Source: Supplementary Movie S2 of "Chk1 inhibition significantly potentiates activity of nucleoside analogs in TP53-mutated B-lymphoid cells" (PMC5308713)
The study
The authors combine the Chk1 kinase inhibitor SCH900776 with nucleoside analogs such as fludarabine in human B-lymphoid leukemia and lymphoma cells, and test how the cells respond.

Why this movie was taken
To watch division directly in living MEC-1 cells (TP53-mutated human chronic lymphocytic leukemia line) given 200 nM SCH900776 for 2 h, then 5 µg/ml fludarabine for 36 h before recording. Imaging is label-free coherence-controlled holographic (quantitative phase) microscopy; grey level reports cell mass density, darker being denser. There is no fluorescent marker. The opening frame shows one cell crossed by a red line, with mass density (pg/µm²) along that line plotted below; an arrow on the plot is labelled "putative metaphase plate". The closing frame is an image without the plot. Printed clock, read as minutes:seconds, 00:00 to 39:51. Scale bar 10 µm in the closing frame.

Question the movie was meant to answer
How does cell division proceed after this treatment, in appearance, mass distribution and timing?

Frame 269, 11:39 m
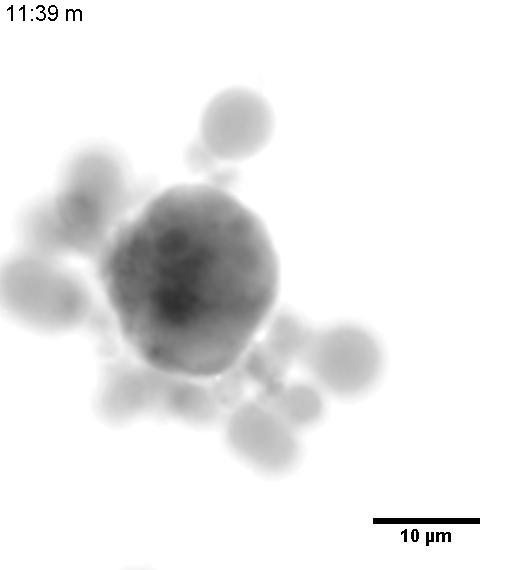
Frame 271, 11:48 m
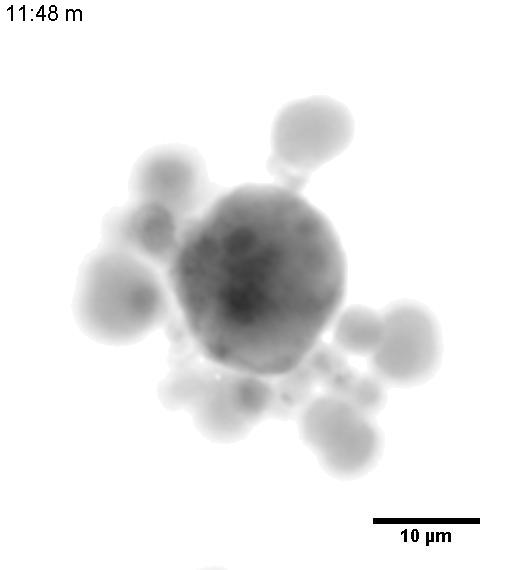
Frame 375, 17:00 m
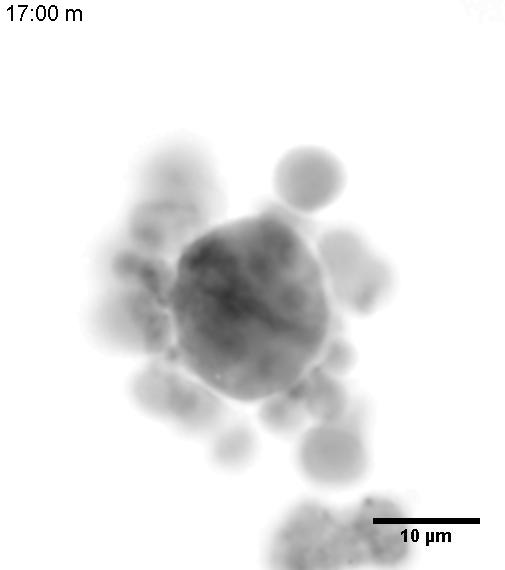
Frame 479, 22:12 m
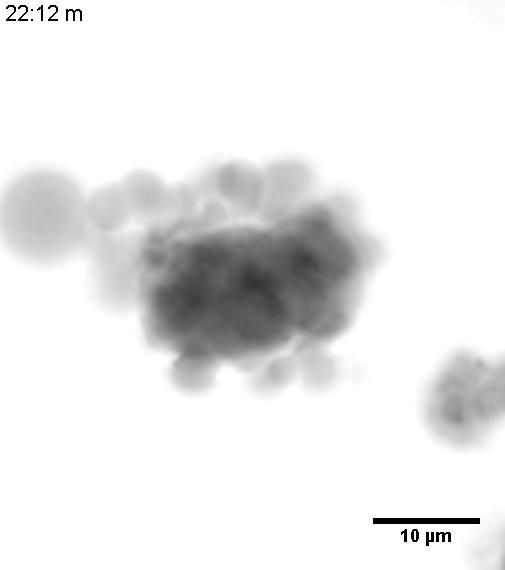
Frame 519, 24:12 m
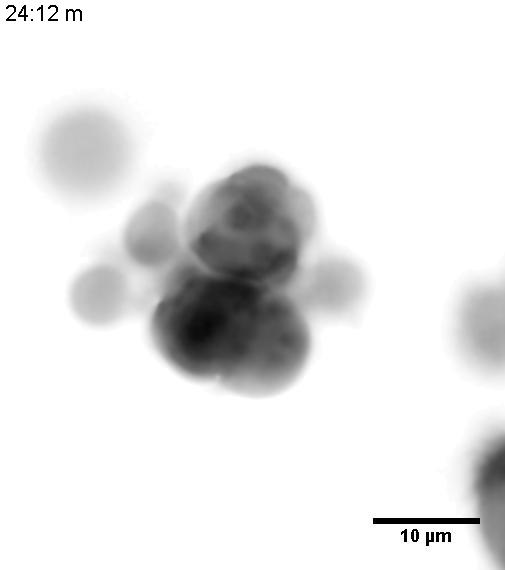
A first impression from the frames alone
Blebbing over the whole surface comes before a division-like constriction. Seen: blebs emerge from 08:27 with no visible segregation. A first partition shows only at 21:24-21:30, and two main bodies are present by 25:18. Established: normal anaphase blebs are usually smaller and mainly polar, and accompany furrowing. Inference: cortical contractility may have risen about 13 minutes before it was focused at an equator, through early global RhoA or ROCK activation, or through apoptosis overlapping mitotic exit. The order is unusual, but death alone can also split a cell into lobes.

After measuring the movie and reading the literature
Drug-treated cell bubbles all over, then splits
In the one drug-treated leukemia cell filmed, the visible chromosome plate faded, bubbles then covered the whole surface, and only later did the cell part into two main bodies; the film cannot tell a disturbed division from cell death that looks like one.

The decisive tests are missing: there is no DNA, RhoA/anillin or caspase label, and only one treated dividing cell. The cause therefore cannot be told.

What is seen in that cell (1 of 1) is an order of events. A thin dense line, the putative metaphase plate, breaks up at clock 02:36-04:06. The first bleb appears at 08:27 and blebs soon surround the cell. Area outside the core rises from 21 to 316 µm2 while the core shrinks from 278 to 202 and summed darkness falls only about 5% at first, as if cytoplasm were squeezed outward. Under one rule applied to both movies, blebs fill 8-11 of 12 sectors; the single untreated dividing cell gives 1-3, part of it contact with neighbours. A seam appears at 21:18-21:30 and two main bodies by 25:18.

Two corrections follow. The plate had already dispersed before blebbing, and anaphase along the optical axis would look the same. And a line crosses the core from about 14:36 to 17:06, earlier than the reported first partition, though only modestly above background.

Several results weaken a division reading. Density in the bodies declines, a third piece and debris persist, and late bodies are not clearly unequal. Untreated non-dividing neighbours also form protrusions. Co-treated MEC-1 cells are often Annexin-positive by 48 h. The recording jumps, losing 51 s, 24 s before the first bleb; texture shows the cell is the same.

The 13-minute lag is unsafe. The text gives 20-22 min for untreated and 14 min for treated division; the clocks print 06:30 and 39:51. A factor of three, exchanged between movies, would reconcile them (inference), leaving about 4 min. The control scale bar also disagrees with its own plot.

I put disturbed mitotic exit with unfocused cortical contraction at 0.42, apoptosis mimicking division at 0.38, and tilted anaphase with exaggerated blebs at 0.15. These are judgements.

The paper already reports blebbing, a poor plate and aberrant division here, but not the order. The nearest known case is blebbing at metaphase exit before variable furrowing under Tumor Treating Fields (PMC4444126). What remains new is that order in one drug-treated cell. The test is DNA, anillin and caspase reporters in many treated cells, with caspase or ROCK inhibition.

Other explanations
(1) Apoptosis in mitosis whose lobulation mimics division, about 0.38. For: sudden global blebbing; the paper calls it a sign of apoptosis; Fig. S2B; declining density and debris; pulverised chromosomes in 18 of 43 co-treated mitoses. Against: two rounded bodies persist to the end of filming, which is only 14.5 clock minutes after 25:18. No caspase blot exists for MEC-1 (S2C is NALM-6).
(2) Anaphase along the optical axis with exaggerated anaphase blebs, furrow seen late because of tilt, about 0.15. For: plate line gone 4-6 clock minutes earlier; line in the core from 14:36. Against: 8-11 of 12 sectors against 1-3 in control.
(3) Stage, handling or light event at the gap triggers blebbing, about 0.05. For: 24 s before the first bleb. A cell swap is rejected (r 0.71 against 0.31).
Timing caveat: the text gives 20-22 min untreated and about 14 min treated, but the clocks print 06:30 and 39:51. Times three gives 19:30; one third gives 13:17, so clocks may be exchanged (inference), making the 13-min lag about 4.3 min. Alternatively, 14 min may run from 08:27 to about 22:30. The control scale bar (63 px per 10 µm) also disagrees with its own plot (about 110 px per 10 µm).

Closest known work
Nearest opened: PMC4444126 (passages), Tumor Treating Fields. Same: plate forms, then violent blebbing at the expected time of metaphase exit with disordered chromosomes, then failed, defective or sometimes successful furrowing; it cites ECT2, anillin or septin loss giving similar blebbing. Sham cells also blebbed, less. Differs: electric field, adherent labelled cells, no Chk1 or fludarabine. Left as new: only the drug setting, the label-free mass record and the order in one cell. PMC5308713 (source, opened): blebbing and aberrant division, not the order. PMC7530791 (opened at passages): Chk1 inhibitor MU380 plus gemcitabine gives premature mitosis and mitotic catastrophe; no 'bleb' match. PMC4372376 (opened at passages): holographic separation of apoptosis and oncosis; no mitotic case in passages read. PMC4703612 and PMC8490981: search openings only.

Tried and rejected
First segmentation returned nothing, replaced. Bleb polarity vectors gave no stable axis. The line score works in control (7-12 with plate, below 5 after frame 325) but is only modestly above background in the blebbing cell. Cell swap at the gap rejected. 'Unequal bodies', in my first draft, is withdrawn: late summed densities are 0.99 and 1.28 (frame 801), 1.08 and 1.18 (825); earlier larger differences are confounded by overlap. '12 of 12 sectors' depends on threshold (8-11 when matched). Searches found nothing closer than PMC4444126.

